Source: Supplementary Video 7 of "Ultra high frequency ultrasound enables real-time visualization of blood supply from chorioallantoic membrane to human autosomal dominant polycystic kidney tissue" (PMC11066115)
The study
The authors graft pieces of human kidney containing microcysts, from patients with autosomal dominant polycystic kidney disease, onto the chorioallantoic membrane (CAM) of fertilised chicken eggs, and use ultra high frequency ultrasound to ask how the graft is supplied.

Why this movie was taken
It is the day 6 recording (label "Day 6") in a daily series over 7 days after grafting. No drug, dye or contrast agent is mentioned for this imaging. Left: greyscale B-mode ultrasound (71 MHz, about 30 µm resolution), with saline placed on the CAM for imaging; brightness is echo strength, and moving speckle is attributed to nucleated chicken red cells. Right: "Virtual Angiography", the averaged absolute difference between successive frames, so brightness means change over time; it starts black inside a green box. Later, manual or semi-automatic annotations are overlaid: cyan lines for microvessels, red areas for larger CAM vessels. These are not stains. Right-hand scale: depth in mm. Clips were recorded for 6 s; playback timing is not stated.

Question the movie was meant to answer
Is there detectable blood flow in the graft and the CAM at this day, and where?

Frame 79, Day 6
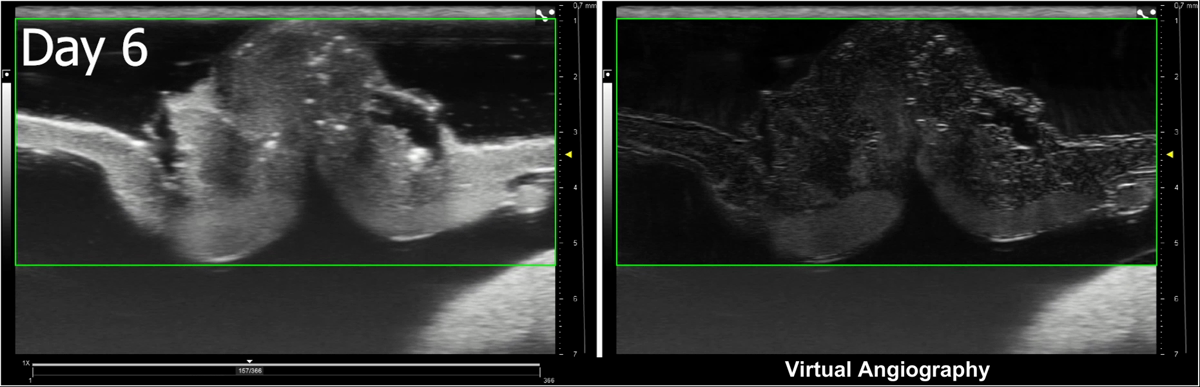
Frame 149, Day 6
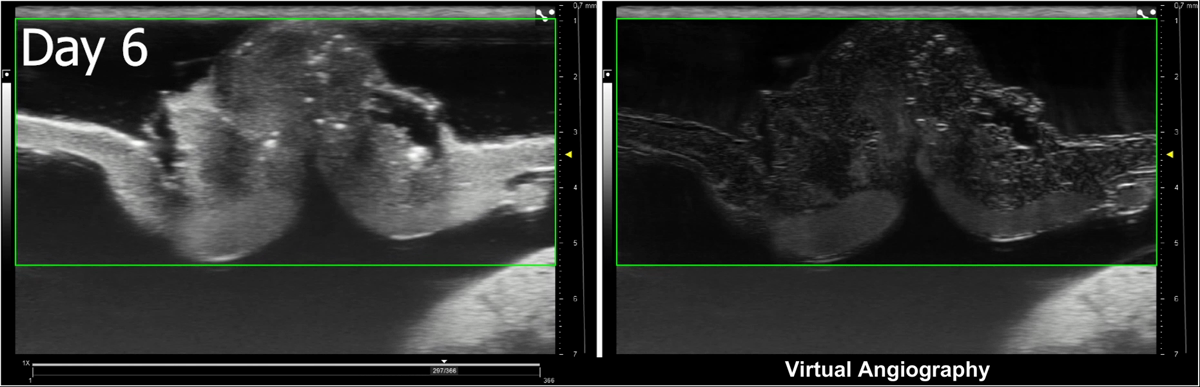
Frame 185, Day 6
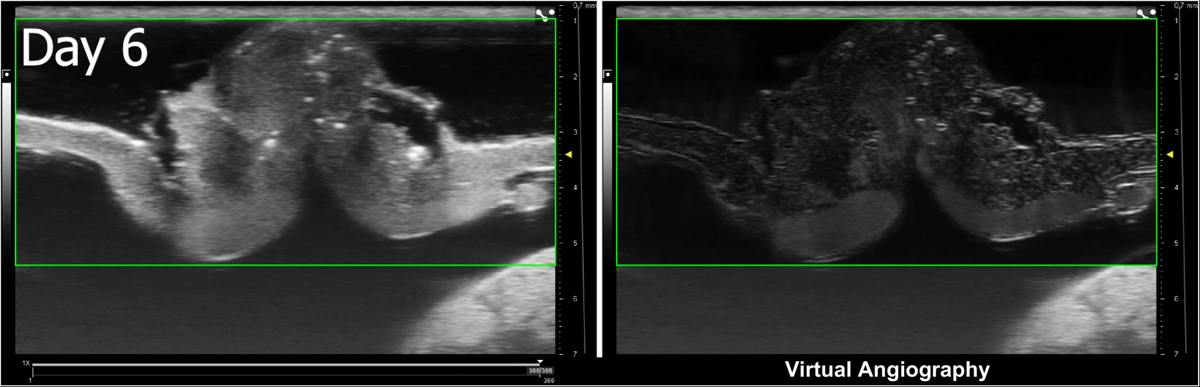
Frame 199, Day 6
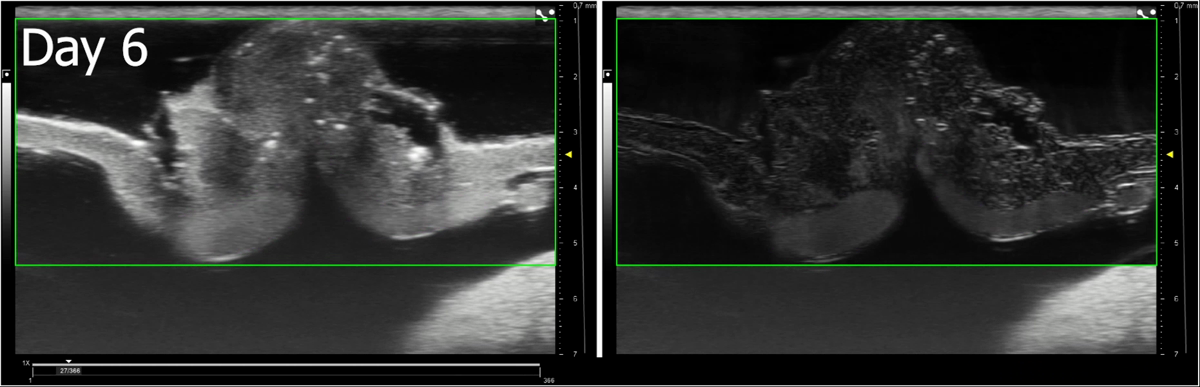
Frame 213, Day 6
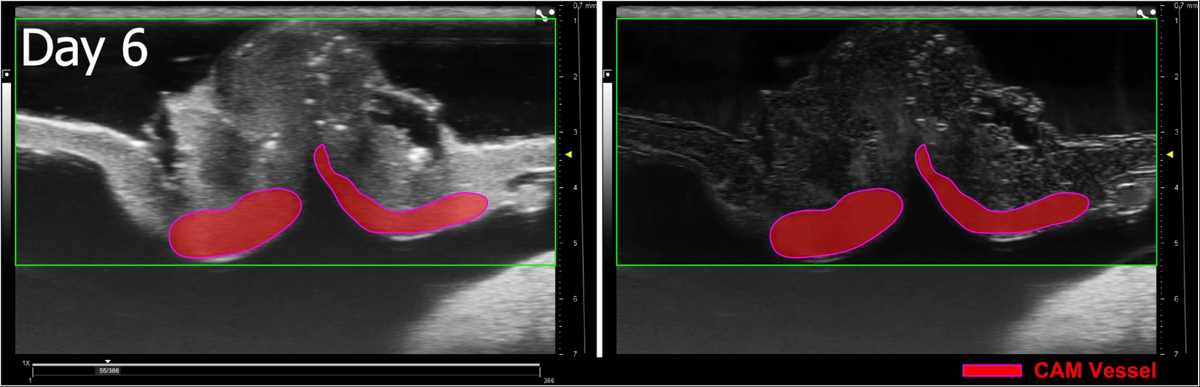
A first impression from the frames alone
The best candidate entry route for blood lies in a column under a bright moving reflector, with a straight vertical edge. In the averaged map, the soft patch read as the entry route has an abrupt, nearly vertical outer edge. It begins just below the strong reflector with banded signal. Vertical edges along the beam and a position under a reflector that rocks with each beat raise an alternative the notes did not test: reverberation or ring-down behind the reflector, or an acoustic window between shadows, could shape or feed this signal. Against that, the haze also continues toward the cleft away from the reflector, and its speckle is partly renewed between beats. If the artefact explanation held, the strongest evidence for perfusion inside the human tissue would weaken. If excluded, the patch would be the most likely perfused core of the graft. Geometry is seen; cause is inference.

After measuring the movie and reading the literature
Flickering patch in graft is probably flow
A flickering patch beside a bright echo in one kidney graft on a chick membrane behaves more like slow blood mixed with still tissue than like an echo artefact, but the authors had already drawn a small vessel through it and a larger, clearer flow channel lies nearby.

The question is whether a soft bright patch in the day 6 map is blood near the graft's cleft or an echo artefact hung beneath a bright, moving reflector. No second angle, contrast or stopped heart is available, so blood can only be inferred, and from one patch in one movie. I asked whether fine speckle is renewed after tissue motion is removed, using the large CAM vessel as positive control and still graft as negative control.

The geometry is only partly as described. The near-vertical left edge is real but follows the margin of a stable dark region. The flickering focus lies left of the reflector's centre, under which speckle is stable (0.93), and this reflector moves least of three tracked.

The patch behaves like blood mixed with still tissue. Its correlation is 0.84 at one frame and 0.79 five beats later; still graft gives about 0.96 and 0.93, the vessel lumen 0.45 and 0.38. The loss is the same when the reflector is quiet or fast, and reflector motion and brightness explain 0.29 of its variance against about 0.6 in still tissue. I then built the rival: copies of the real reflector added to still tissue left correlation at 0.96-0.98 in 6 of 6 versions, while vessel flicker at 0.7 strength reproduced the patch's values. An acoustic window is unlikely because the vessel below shows no step across the edge.

Several results count against a strong claim. Speckle is stable below 16 of 21 reflectors, but the five exceptions include a small spot over this patch. The patch recovers slightly with the beat, so some motion remains. It ranks only at the 12th percentile of windows. In Supplementary Video 9 most tissue decorrelates, probably from out-of-plane movement, so low correlation alone does not prove flow. A vessel just outside the plane could also contribute.

Nor is the patch the best entry route. A larger oblique channel beside the cleft decorrelates more (0.73; 786 against 100 pixels). Cleft channels appear on days 4 and 5, 2 of 3 other days; day 7 is ambiguous. Grey-scale cannot say whether patch or channel lies in human tissue or thickened membrane.

The authors already draw a microvessel through this patch into the channel, without an artefact test in the text. The artefact reading is not supported; the likely answer is already in the source paper. What remains is a caution about one map: 47% of drawn microvessel pixels in this field run through stable speckle, though thin vessels could be missed.

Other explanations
(a) Reverberation or ring-down: about 0.06. Injected copies do not decorrelate speckle (6 of 6); the column under the reflector's centre is stable (0.93); the brightest reflector (413,156) has 0.96 beneath it. Against dismissal: the spot (262,158) has 0.77-0.80 beneath it, with flanks 0.94 left and 0.81 right. All five exceptions lie at x 262-340 around the cleft, which also fits bright spots lying beside vessels. The injection modelled in-plane copies only.
(b) Acoustic window: about 0.03 as the cause. The CAM vessel below shows no step across the edge (brightness 96.6 at x 235, 90.8 at x 255; |diff| 4.8 to 5.4).
(c) Electronic noise: about 0.02. The dimmer neighbour at the same depth has broadband SD 1.9 against 4.85.
(d) Out-of-plane strain, or slice-thickness pickup of a nearby CAM vessel: about 0.17. The beat-locked recovery is slight (+0.025), which argues against strain as the main cause but shows some contribution. Partial volume of a neighbouring vessel cannot be excluded from one plane; it would still be blood, but not in the graft.

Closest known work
Nearest: PMC11066115 (source, opened): same patch drawn as a microvessel, graft perfusion supported at 12 h by histology and ICG; it has no artefact test for this patch. PMC6962275 (opened at passages): contrast-free thyroid microvessel ultrasound in which pulsatile and out-of-plane motion confound small-vessel maps and cross-correlation is used to correct or detect it; same logic, different organ and Doppler data. PMC10000919 (opened at passages): uveal melanoma grafts on CAM by high-frequency ultrasound, colour Doppler, OCT angiography and fluorescein; same aim, no reflector test. PMC6863465, PMC7509671, PMC11348193 (abstracts only): speckle decorrelation measures blood flow. Left as new: only the artefact check on this one patch.

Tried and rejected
Flow direction from space-time correlation: peaks at zero shift even in the large CAM vessel, because the movie shows about every second raw frame; uninformative. Noise and brightness scaling as sole causes: rejected. Supplementary Video 9 as a tissue control: failed, most tissue decorrelates. First cyan mask empty because that frame had no line; redone on frame 500. Day 7 reflectors missed at first threshold; repeated lower, 9 of 12 stable, with exceptions in an already decorrelated dome. My earlier statement that the patch shows no recovery with the beat was too strong and is corrected.

